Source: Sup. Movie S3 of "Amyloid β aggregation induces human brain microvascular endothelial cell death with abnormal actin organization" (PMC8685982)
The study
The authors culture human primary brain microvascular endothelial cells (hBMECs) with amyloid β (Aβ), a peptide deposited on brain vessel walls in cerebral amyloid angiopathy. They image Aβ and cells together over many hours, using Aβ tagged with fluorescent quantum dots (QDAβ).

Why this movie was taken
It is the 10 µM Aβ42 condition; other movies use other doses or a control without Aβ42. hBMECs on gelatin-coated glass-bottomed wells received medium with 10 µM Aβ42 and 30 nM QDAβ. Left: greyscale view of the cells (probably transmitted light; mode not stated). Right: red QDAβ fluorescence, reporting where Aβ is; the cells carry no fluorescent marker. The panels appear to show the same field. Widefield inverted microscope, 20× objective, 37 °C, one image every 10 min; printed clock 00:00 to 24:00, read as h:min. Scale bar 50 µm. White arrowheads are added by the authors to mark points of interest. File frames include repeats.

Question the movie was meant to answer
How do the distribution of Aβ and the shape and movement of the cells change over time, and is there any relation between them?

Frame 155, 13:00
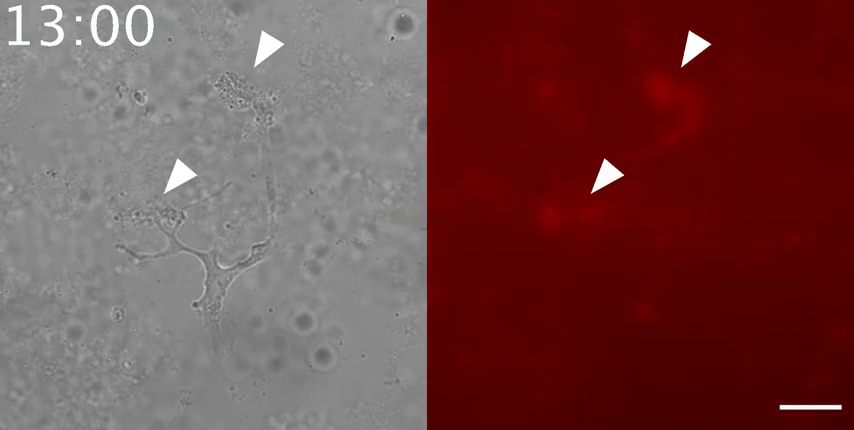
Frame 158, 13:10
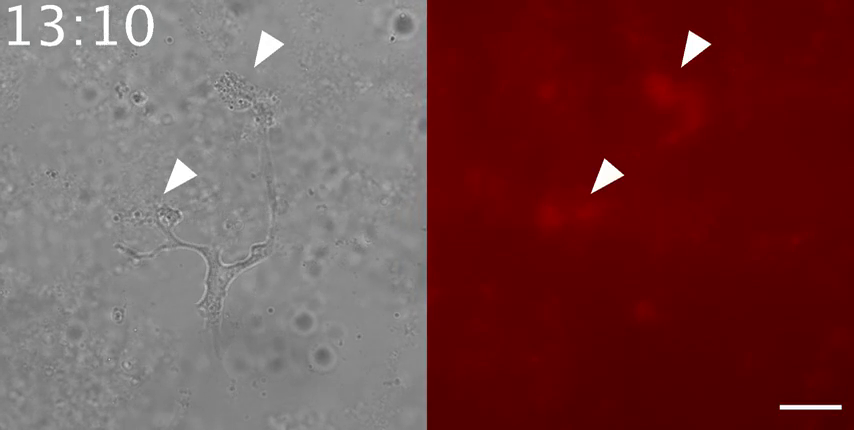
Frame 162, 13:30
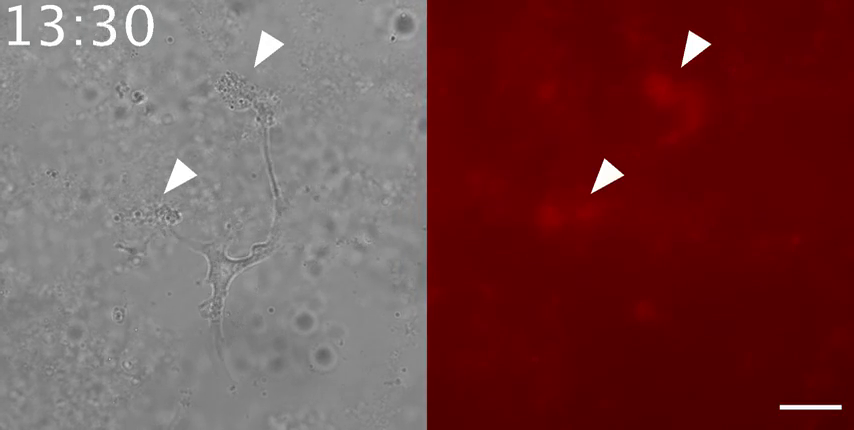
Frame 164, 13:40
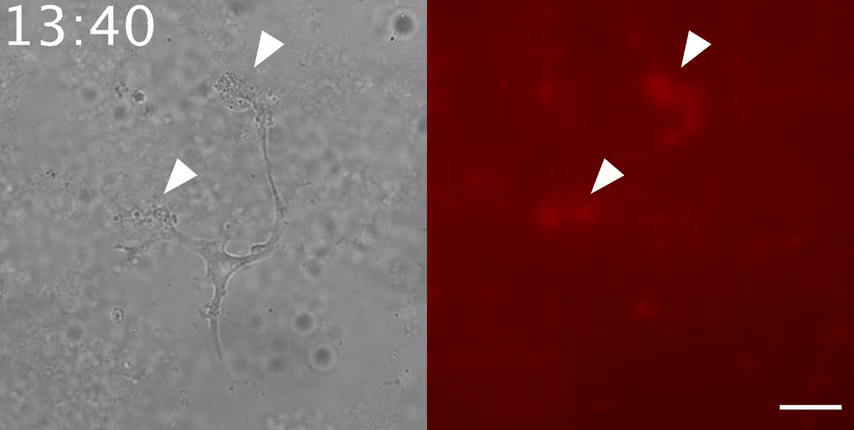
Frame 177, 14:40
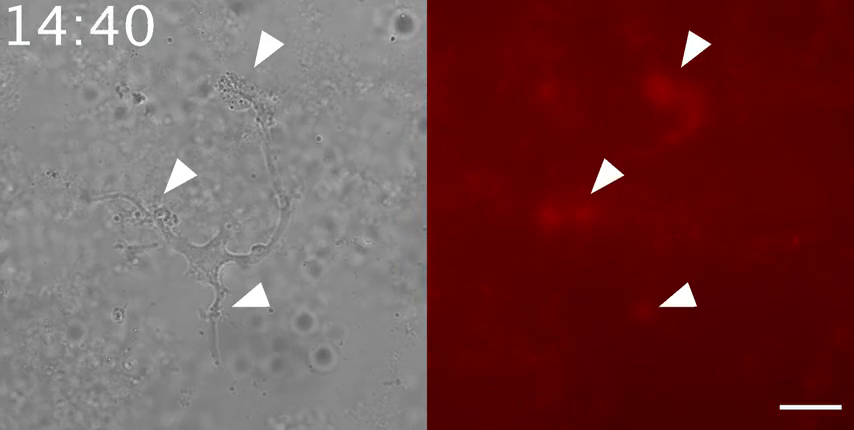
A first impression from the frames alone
The confined cell body sits along a border between Aβ-rich and Aβ-poor substrate. Seen: from about 13:00 a faint mottled QDAβ pattern fills much of the bay framed by the arm, the body and the streak. The ground on the tail side stays darker in QDAβ and smoother in transmitted light to the end. The body stays near this border for about 11 h, and only the thin tail goes far into the smooth side. Parts of the smooth ground were not covered by the cell body in any frame shown, so sweeping by the body cannot easily explain them. Inference: besides point anchors, the cell may be held by an adhesion step between two kinds of surface, as cells can be at known adhesiveness gradients. A pre-existing difference in the gelatin coat could produce both the patchy Aβ and the cell's position. Uneven illumination may exaggerate the QDAβ step.

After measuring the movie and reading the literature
Tethered brain-vessel cell sits beside patchy amyloid
One brain-vessel cell spent about half a day beside the edge of an amyloid-poor patch, but the edge sharpened around a cell that had already nearly stopped, so the edge is not shown to hold it.

What is missing comes first. The movie cannot show adhesion at the glass, the gelatin, or the force on any anchor. It follows one cell. A test of my own preferred account also failed in its simple form: the body does not lie at the balance point of its three anchors, but about 50 µm away.

The reader's observation is real. Ground below and right of the cell stays smooth and poor in fluorescent Aβ, while the bay framed by its limbs becomes mottled. After correction with the movie's own early haze, the bay-to-tail-side ratio is 1.00 at 1 h, 1.09 at 10 h and 1.385 at 24 h. Similarly lit patches also separate, from 1.08 to 1.33. Lighting is not the cause, and the edge starts by about 8-10 h, earlier than stated. From 10 h the body stays within about 34 x 24 µm, and in 20 of 20 points from 11 to 21.5 h it sits at an intermediate Aβ level. That favours the reader's idea.

The order of events does not. The body was already near its later place at 9-10 h, when the step was 4-9%. Between 10.5 and 11 h the level under it halved while it moved only about 6 px: mainly, the edge came to the body. By 22-23.5 h it sat on the poorer side, and its tail lay far inside poor ground. I withdraw my earlier claim of repeated body crossings, since most side changes are tiny. The random-shift test gives p = 0.17 here, no support in S4, and a threshold-dependent hint in S5; S1 is uninformative. Also, red light here is a widefield projection. The authors report Aβ about 1000 µm thick at 20 µM, so much of this 10 µM pattern may lie above the cell (inference).

The account I keep, at 55%, is that Aβ anchors limit the cell's range, as the paper reports, and a patchy edge develops beside it. All three arrowed anchors persist. In S4 one marked cell was cut and left its anchored remnant behind. General slowing by Aβ, or the cell shaping its local edge, remains possible.

The paper prints this cell in Fig. 2A without marking an edge; Figs 1, 3 and 4 do not report one. True adhesion edges that turn cells are known from patterned surfaces. What is left as new is a single-cell coincidence. Confocal imaging at the glass, a gelatin stain and Aβ stripes, over many cells, would decide.

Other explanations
1) Adhesion step holds the body (the finding), about 12% (raised). For: level 0.43-0.71 in 20 of 20 points from 11 to 21.5 h; edge follows the body at middle thresholds. Against: body slowed before the step was strong; body drifts to 0.26-0.37 by 22-23.5 h; tail crosses far into poor ground (1 of 1 tail); random-shift test 22 against 37 px, p = 0.17; QDAβ is a widefield projection, and the authors give an Aβ thickness of about 1000 µm at 20 µM, so it need not map the glass. 2) Cell shapes the local edge by gathering or clearing Aβ, about 15%. For: the edge comes to a standing body; deposits mark former cell parts; smooth crescent hugs body and tail. Against: edge and smooth ground extend far beyond recorded cell motion. 3) Uneven gelatin, about 5%: QDAβ ratio 1.00 at 1 h gives no sign of it, but there is no gelatin stain, so untested. 4) General slowing by Aβ or declining health, unrelated to edge or anchors, about 11%: median speed falls at about 10 h; no death marker in this movie. 5) Illumination alone, below 2%.

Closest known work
PMC8685982 (source, opened): same cell; confinement by Aβ anchors reported; left over: the measured edge, its timing and the body's place beside it. PMC8759655 (opened passages) is nearest for a true boundary: cells extend pseudopods past an adhesive/non-adhesive edge, retract and move along it; patterned surface, no amyloid. PMC8123791 (opened passages): titin amyloid on half a cover glass lowers fibroblast adhesion; another amyloid, pre-coated, no cell followed at an edge. PMC7735170 (opened passages): myoblasts choose between netrin-1 coverages only above a ratio of about 2.3; the QDAβ ratio here is at most 1.4, but projected display units are not coverage. PMC7139405 (opened passages): cell-free QD imaging of Aβ aggregates that thicken with time. PMC8512672 (search result only, not opened): cell adhesion on RGD-bearing amyloid-like fibril gradients.

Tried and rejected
Dropped from my first draft: that the body repeatedly crosses the edge. On contemporaneous maps 5 side changes in 29 points occur mostly within 0.05-0.1 of the cut. On the fixed late map the poor-side share of the body is 59% at 11 h, 7% at 13 h and 66-88% at 22.5-23.5 h, but that map and the motion-based body outline are both imprecise. Dropped: that the body sits at the balance point of its anchors (test failed; anchor positions are Aβ peaks, so approximate). Illumination alone: rejected. Whole-field sweeping: rejected for the far lower right only. Random-shift test: S3 p 0.17, S4 0.41, S1 0.68, not significant. The first S5 run was spoiled by the authors' drawn outline; masked and repeated, threshold 1.00 gives p 0.03-0.09 in three of four windows and 0.25-0.36 in the fourth, not consistent at 0.85 or 1.15 (24 uncorrected tests). Cells are unlabelled, so thin still lamellae would be missed. A check failed on memory and gave nothing.

